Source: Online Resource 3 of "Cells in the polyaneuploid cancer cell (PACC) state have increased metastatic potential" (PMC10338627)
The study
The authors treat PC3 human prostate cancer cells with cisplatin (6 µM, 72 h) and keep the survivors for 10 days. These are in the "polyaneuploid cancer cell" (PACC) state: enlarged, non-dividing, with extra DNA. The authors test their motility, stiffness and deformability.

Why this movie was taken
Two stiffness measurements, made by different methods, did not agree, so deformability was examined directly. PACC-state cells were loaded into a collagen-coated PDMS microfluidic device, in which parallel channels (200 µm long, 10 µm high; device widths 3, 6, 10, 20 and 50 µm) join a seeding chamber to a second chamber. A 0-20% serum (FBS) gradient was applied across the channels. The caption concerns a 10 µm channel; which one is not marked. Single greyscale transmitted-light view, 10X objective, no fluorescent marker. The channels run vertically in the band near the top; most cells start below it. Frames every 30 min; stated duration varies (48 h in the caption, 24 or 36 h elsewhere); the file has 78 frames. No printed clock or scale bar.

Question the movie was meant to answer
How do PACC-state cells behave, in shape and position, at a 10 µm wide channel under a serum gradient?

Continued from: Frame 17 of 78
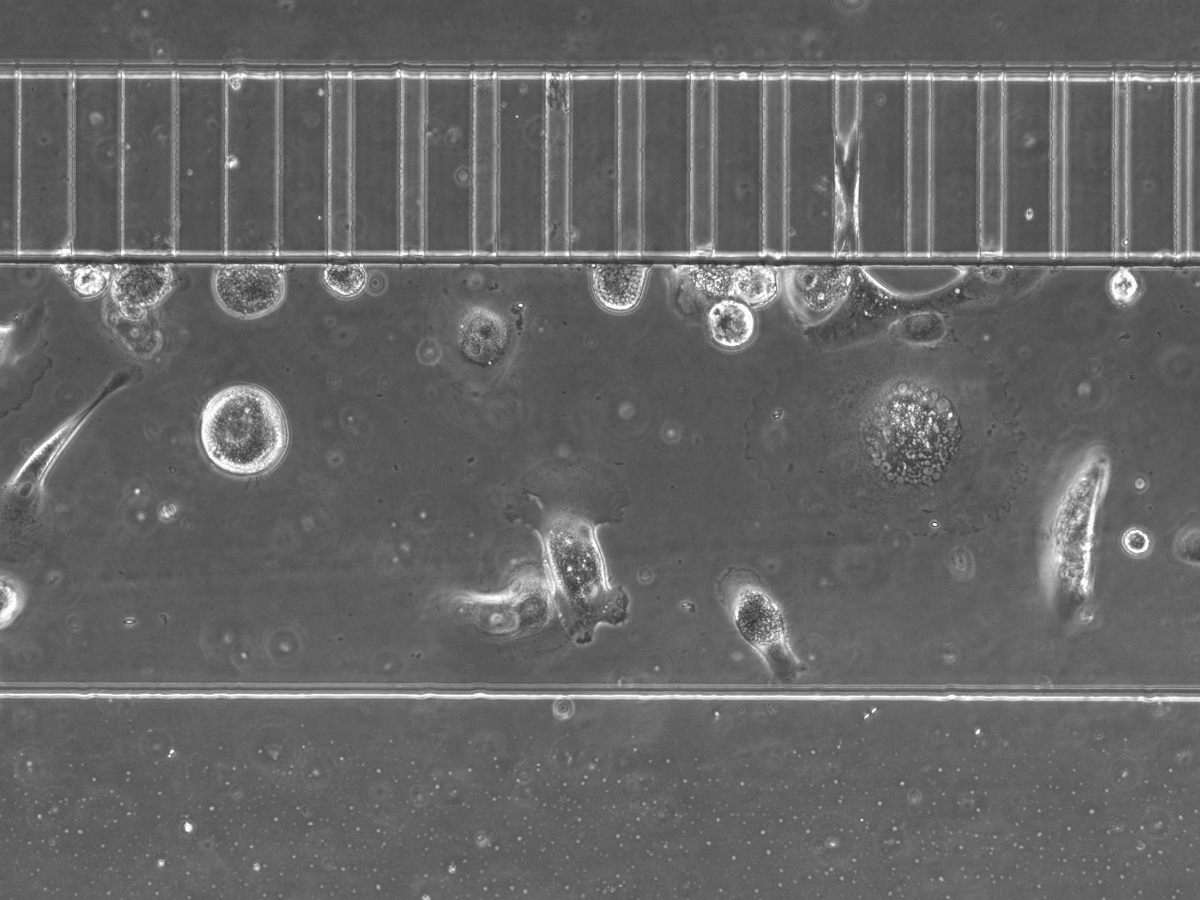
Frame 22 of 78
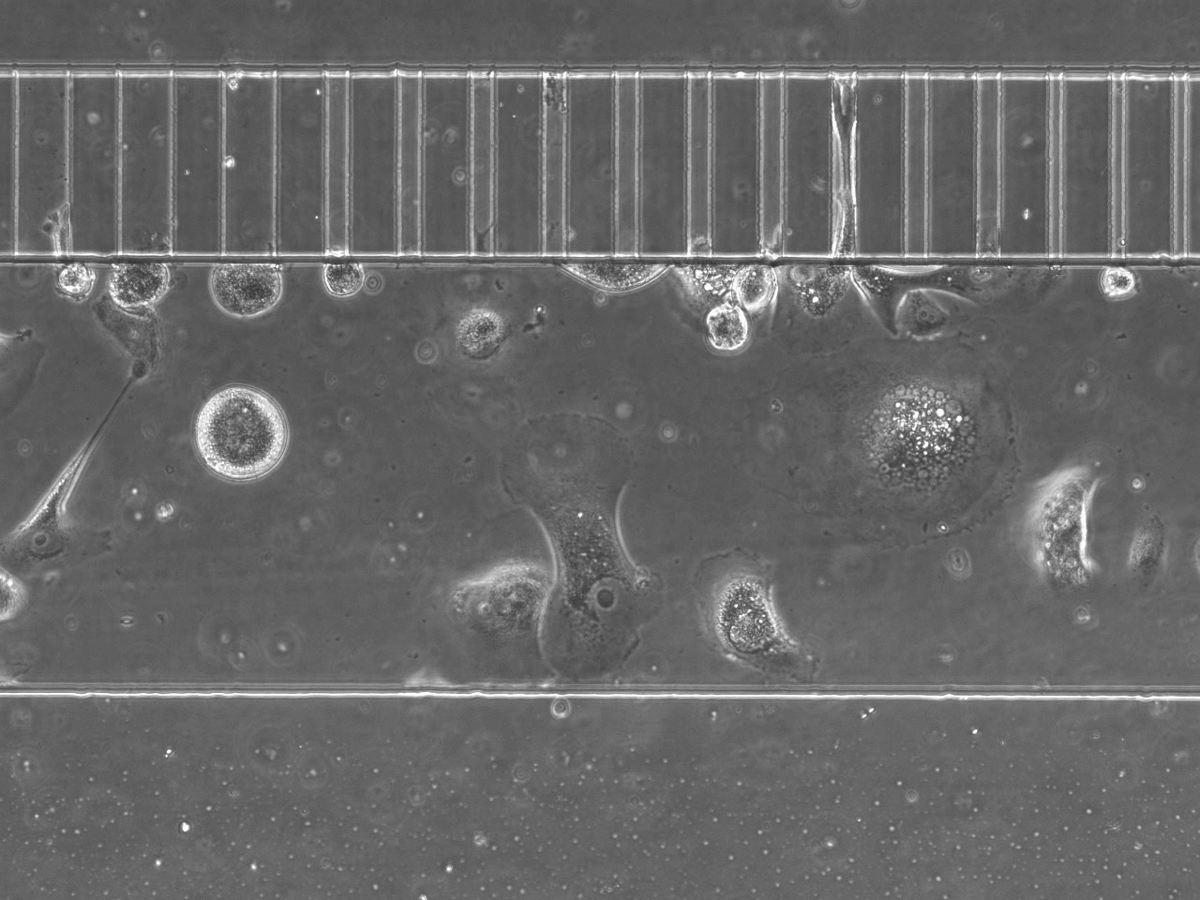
The leading PACC-state process has crossed almost the whole channel without its cell following. About 155 µm long earlier, it now reaches the far end of its 200 µm, 20 µm-wide channel, mostly as strands along the walls. Firm wall adhesion probably lets the thin front resist collapse. Its probable parent, spread in the chamber before, has drawn taut, with concave edges running to the mouth, so the process is under tension. What looks like this cell's nucleus, though, lies beside another entrance about 150 µm along the row. The dark body that shifts 15–20 µm nearer the mouths seems to belong to a flat neighbour with its own lamella, so it is no sign of bulk being pulled in.

The chamber cell with lamellae at both ends resolves nothing: its channel-facing fan expands within an hour, then the opposite end spreads too, stretching it from roughly 205 to 285 µm. Balanced adhesions probably stall it. Flattening also exposes a bright ring about 25–30 µm wide around a dark core, set in a paler, granule-free disc. This is probably a nucleolus inside a large nucleus.

The process in the 50 µm channel regrows to about 50–60 µm, and another mouth cell flattens along the entrances. The giant round cell makes no new front.

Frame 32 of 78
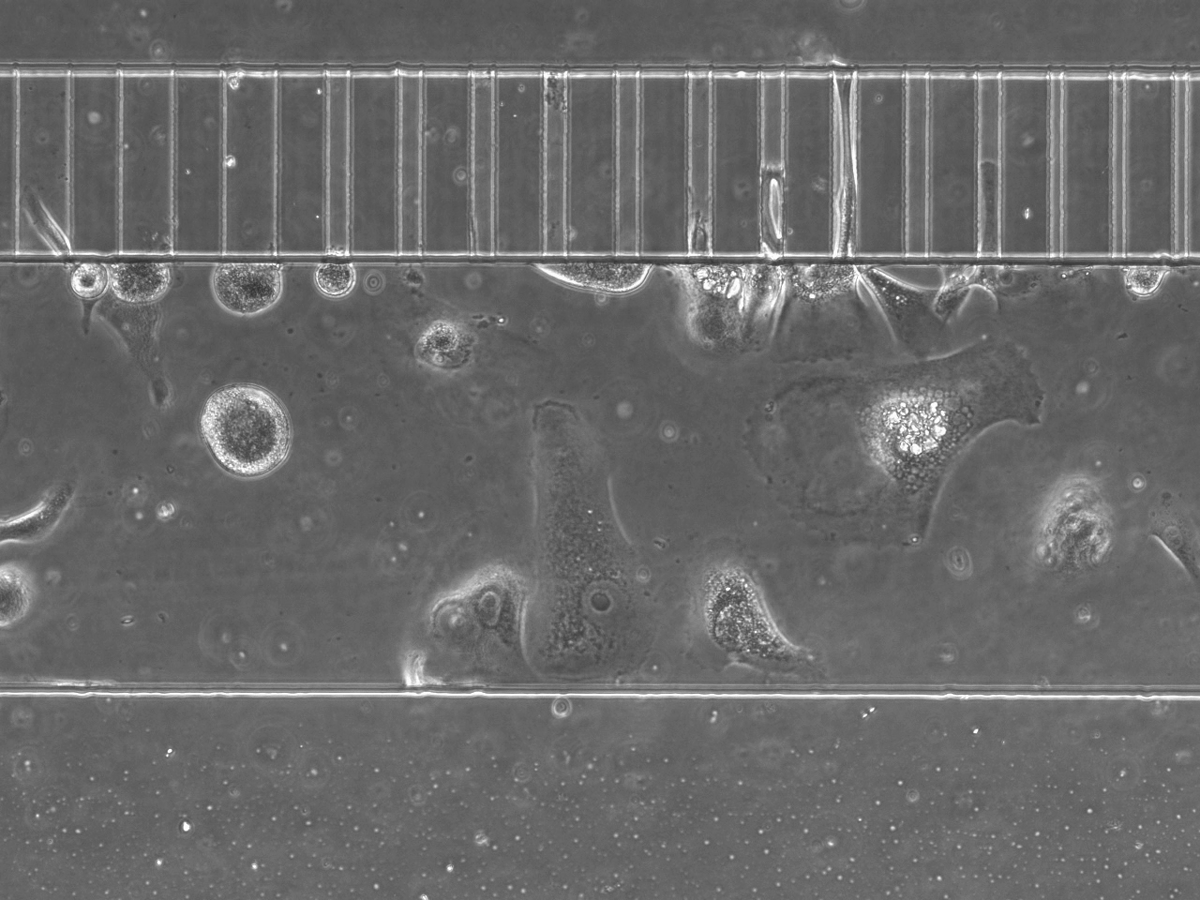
The leading PACC-state process emerges from the far end of its 20 µm channel about two hours into this interval. It fans out roughly 40 µm into the far chamber over the next two hours, then draws back into a thick ruffle beside the exit, so its front has crossed but not moved on. The large granular bodies remain at the mouth. The flat neighbour's dark body shifts toward another entrance, where a process lengthens to about 110 µm.

A third process reaches about 100 µm within 2.5 hours, then slows with a blunt front filling its channel. Beyond it, a fourth begins as a thin, barely visible sheet running ahead of granular cytoplasm, its edges leading along the walls to about 75 µm. One of the 10 µm channels is probed too: a process gets about 45–50 µm in and is gone within three hours, so a narrow width does not stop a thin front from starting.

The skirted cell breaks symmetry within an hour: one sector collapses into a smooth arc between two anchors, while lamellae on both flanks extend it to about 315 µm. Its granular body compacts but barely moves, suggesting tension without net traction. The spindle cell's tether parts and it draws in its tail. The giant cell stays round.

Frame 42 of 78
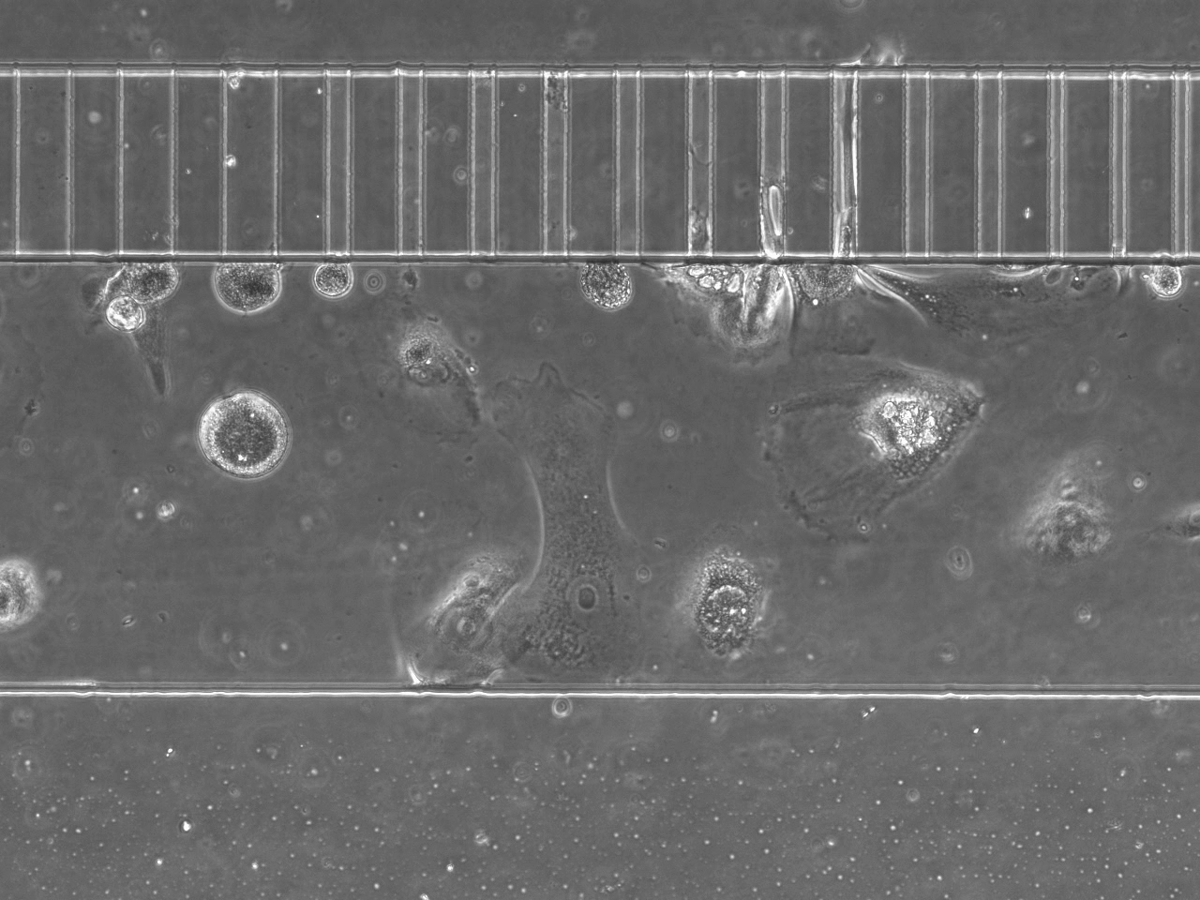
The PACC-state cells' channel protrusions now diverge. The process beside the flat neighbour's dark body collapses within about 2.5–3 hours, and the body flattens across neighbouring entrances rather than springing back, so other adhesions were probably holding it. The 50 µm channel process balls up and withdraws as a small round cell at its mouth shifts about 50 µm away. The blunt-fronted process slips back by about 10 µm, to roughly 100 µm.

The thin sheet in the next 20 µm channel instead advances steadily, from about 75 to 120 µm, or some 9 µm per hour, with its edges leading along the walls and its granular cytoplasm still within 50–55 µm of the mouth. This looks like lamellipodial creep on adhesive walls, with the bulk not drawn along. The leading cell still spans its channel but thins mainly to a strand along one wall, while its ruffled tip creeps sideways past the exit. Its front may be searching for adhesion without pulling enough to bring its bulk in.

In the chamber, the skirted cell loses both anchors, and contraction shortens it to about 230 µm, leaving a fan and a tapered end. The cell with the ringed nucleolus spreads a broad fan toward the channels above a narrowed waist, but its nucleus stays put. Again, large front deformation does not become bulk translocation.

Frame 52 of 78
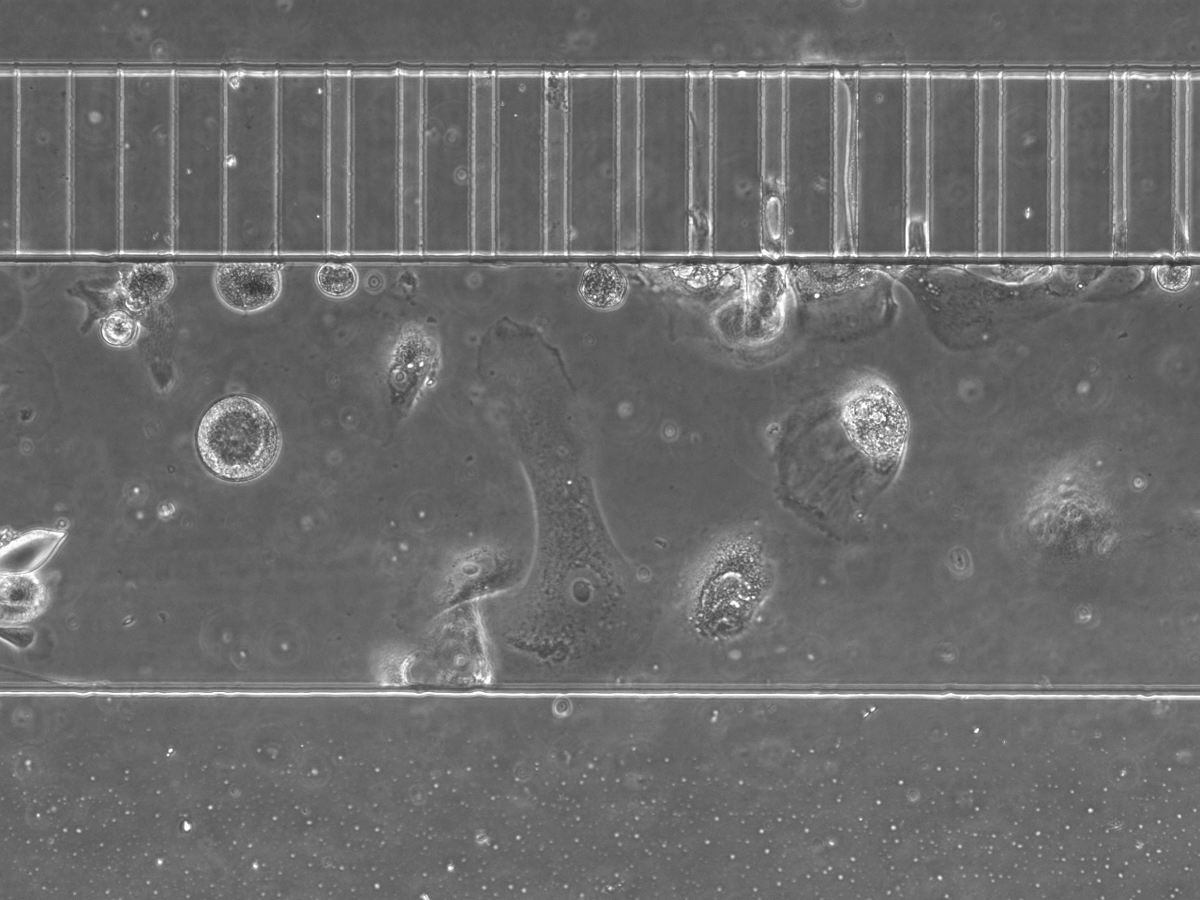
The leading PACC-state cell loses tension without passing its bulk. About 3.5 hours in, its strand in the 20 µm channel becomes wavy; the taut edges of its probable parent disappear later, leaving a broad, scalloped lamella at the mouths. An adhesion probably slipped or contractility fell. The strand still seems to span the channel, with a ruffled remnant near the exit, so crossing with a front does not ensure that the body follows.

The thin sheet in another 20 µm channel keeps creeping, from about 120 to 160 µm, while its granular cytoplasm stays near the mouth, so slow wall-guided extension can outlast the other probes. Probing also begins again: one process reaches roughly 45–50 µm in 1.5 hours, and two of the 10 µm channels now hold processes of similar length, one from a flat cell and one, repeatedly pushed and withdrawn, from a round cell on the mouth. Both cell bodies remain outside. The blunt-fronted process gains nothing.

In the chamber, the skirted cell loses its tapered end early, then its granular body rounds up and moves about 40 µm toward the remaining fan. Rear release may now let tension move its bulk, though not toward the channels. The cell with the ringed nucleolus pushes its front roughly 40–50 µm toward them as its fan narrows, while its nucleus barely shifts. The giant round cell bulges briefly, then rounds again.

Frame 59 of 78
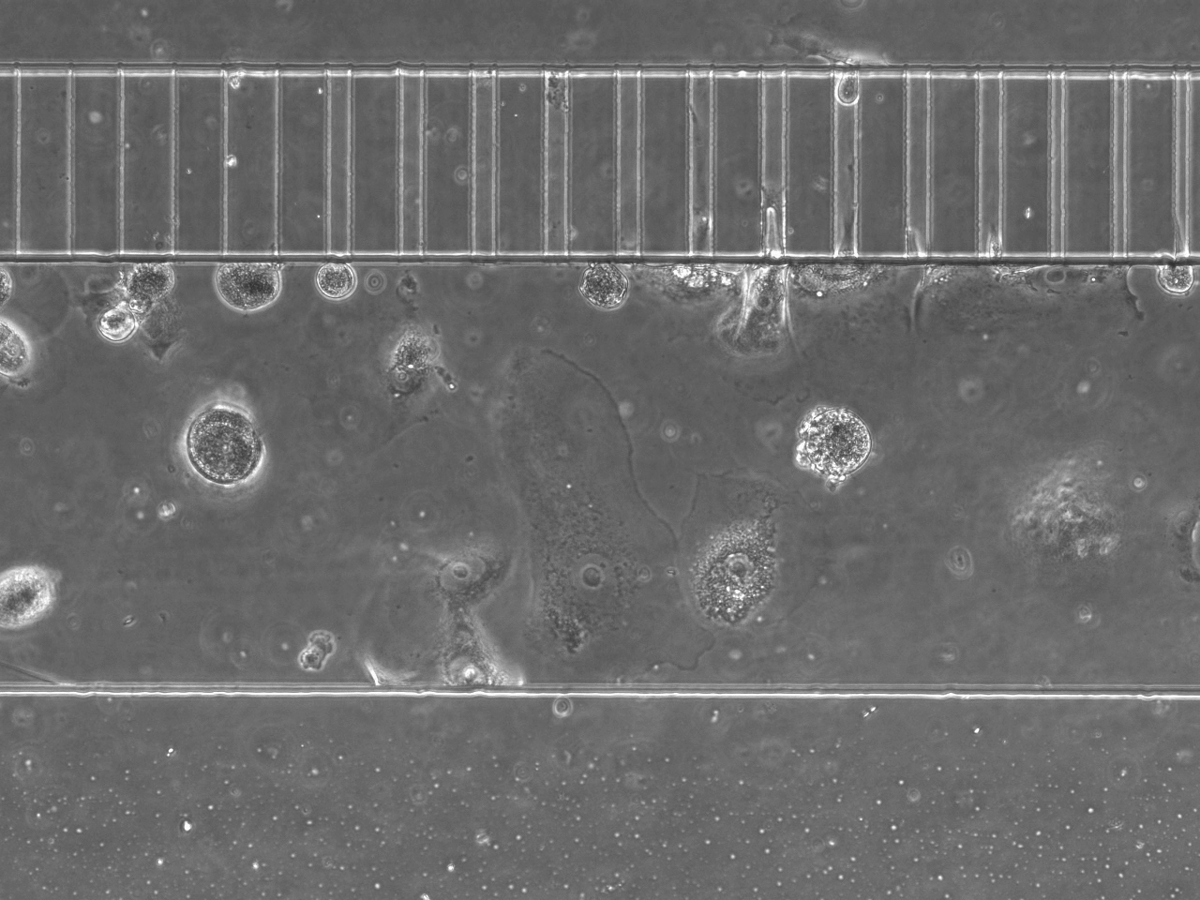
The leading PACC-state process now lets go of the seeding side. Its strand holds for about 1.5 hours, then its near end is free in the next frame and withdraws through the channel at roughly 55 µm per hour, rounding into a teardrop near the exit while the ruffled front spreads along the far chamber. This steady retreat fits a rear being actively hauled in. A dark, tapered process roughly 50 µm long stays at the mouth, but it was already visible below the strand's thin end, so it need not be a broken stump. A torn fragment lacking a nucleus and a smaller cell releasing its tail both remain possible. The large bodies stay outside.

The thin sheet in another 20 µm channel reaches about 165 µm and stops there. One 10 µm channel process collapses, and the other keeps pulsing at about 45 µm. The blunt-fronted process shortens to about 85 µm.

The skirted cell retracts its fan within about two hours, rounds to roughly 80 µm and finally blebs. Its shift was therefore a prelude to rounding rather than sustained migration; blebbing could mean high cortical pressure or early death. The cell with the ringed nucleolus fills in its concave flank with a lamella but withdraws its channel-facing tip by about 30 µm. Its neighbour spreads a thin skirt, so adhesion remains dynamic.

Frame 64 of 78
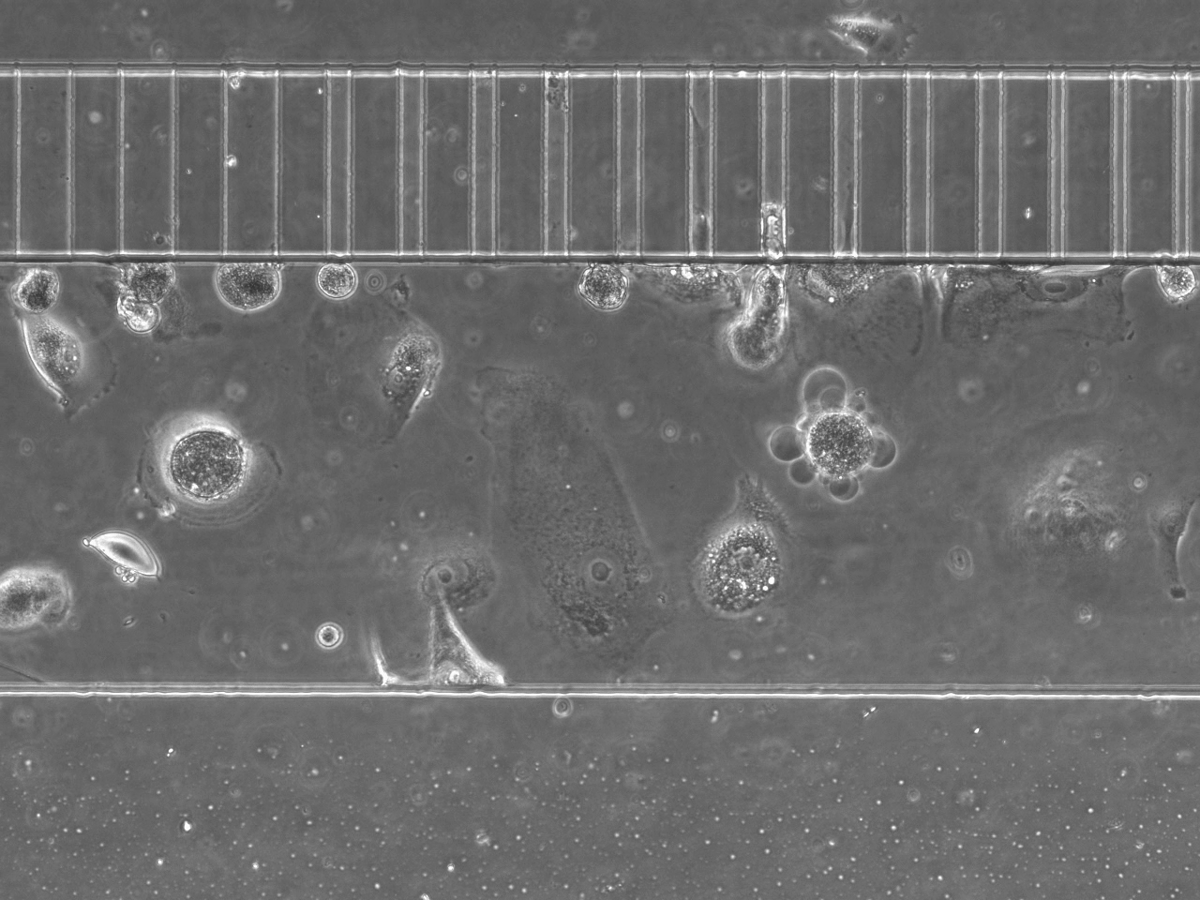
The piece that crossed the 20 µm channel now leaves it completely: within an hour its teardrop pulls free of the exit, and it keeps a thick body with a ruffled front in the far chamber. Cells without nuclei can still polarise and migrate in one and two dimensions [PMC7500557], so this motility does not settle whether it is a fragment or a small cell. The large bodies remain on the seeding side.

The blunt-fronted process in the neighbouring channel withdraws further, from about 85 to 65 µm. A long, bright-edged compartment inside it shortens and gives way to a chain of small rounded ones, probably fluid vacuoles, as in other cisplatin-induced giant cells [PMC9829701]. Its cell draws in its chamber lamella and rounds into a column outside the mouth. A dark, round spot, probably a nucleolus, sits about 50 µm below the mouth for most of this interval, so the nucleus has not entered. Rear contraction is therefore not driving the front onward. Two shorter processes nearby also withdraw, and the last 10 µm channel probe disappears, while the thin sheet holds at about 160 µm.

The skirted cell's blebs multiply and balloon without visibly retracting, which favours dying over motile blebbing. The giant round cell instead regains a skirt, about 155 µm across, late in the interval. The cell with the ringed nucleolus and its neighbour lose lamella, so spreading remains uncoordinated.

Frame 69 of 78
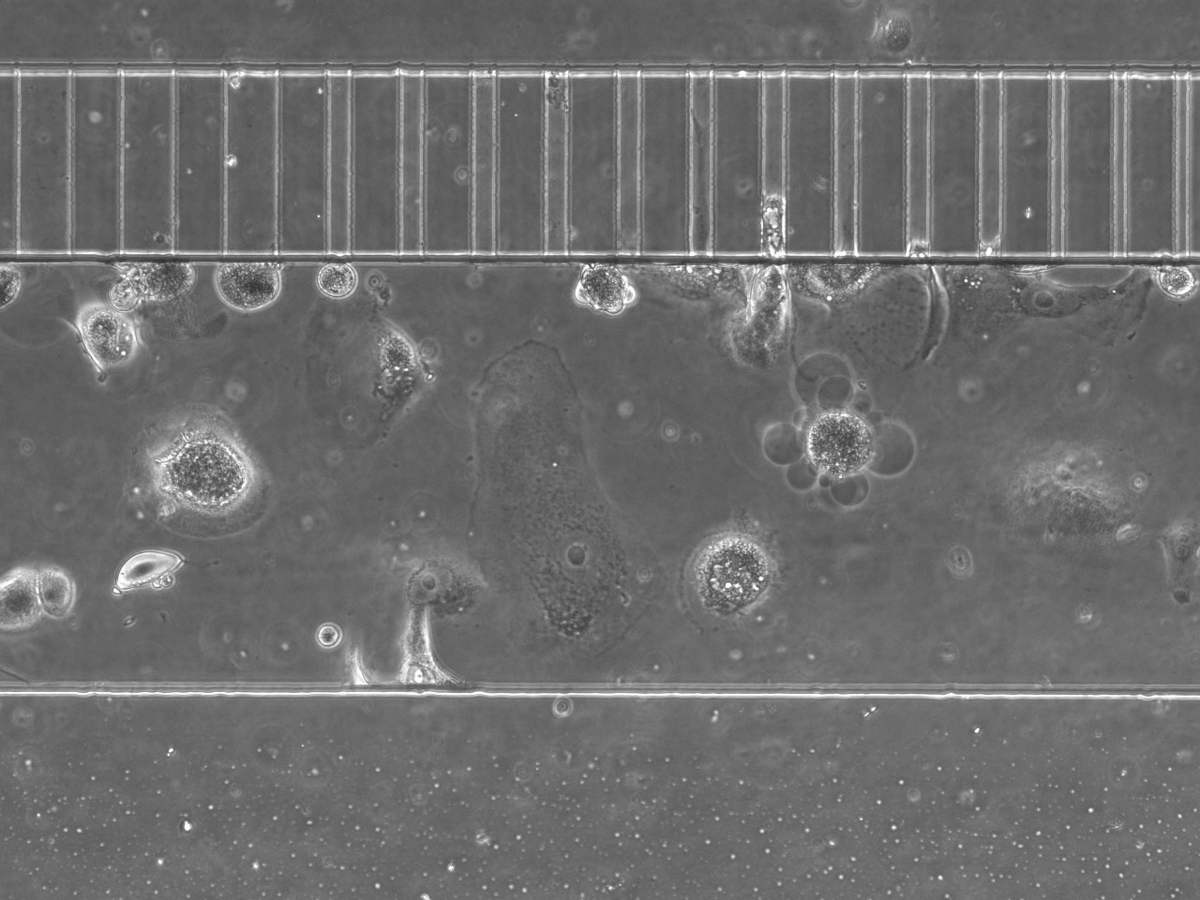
The blunt-fronted process in the 20 µm channel regains about 10–15 µm in 2.5 hours but stays well short of its earlier 110 µm, while the PACC-state cell's outside column becomes less bright and more spread. Its rounded, bright compartments persist as the front moves, so the process is not carrying a visible nucleus. Rear contraction has probably relaxed, or wall adhesion and a nucleus still outside are holding it back. Next door, late in the interval, spread mouth cells push short granular processes roughly 10–15 µm into two more channels. The thin sheet further along holds at about 155 µm without bringing its bulk.

The piece that crossed loses its ruffled front and rounds up to roughly 35–40 µm, having shifted about 30 µm, so its motility is not sustained. It still could be a fragment or a small cell.

In the chamber, the cell with the ringed nucleolus extends its front about 30 µm toward the channels, and its nucleus shifts a similar distance, mostly sideways; this is its first clear body movement. The giant cell flattens into its skirt as its bright rim fades. The ballooned blebs enlarge further and pale, strengthening the case for death, while another mouth cell begins to form small blebs.

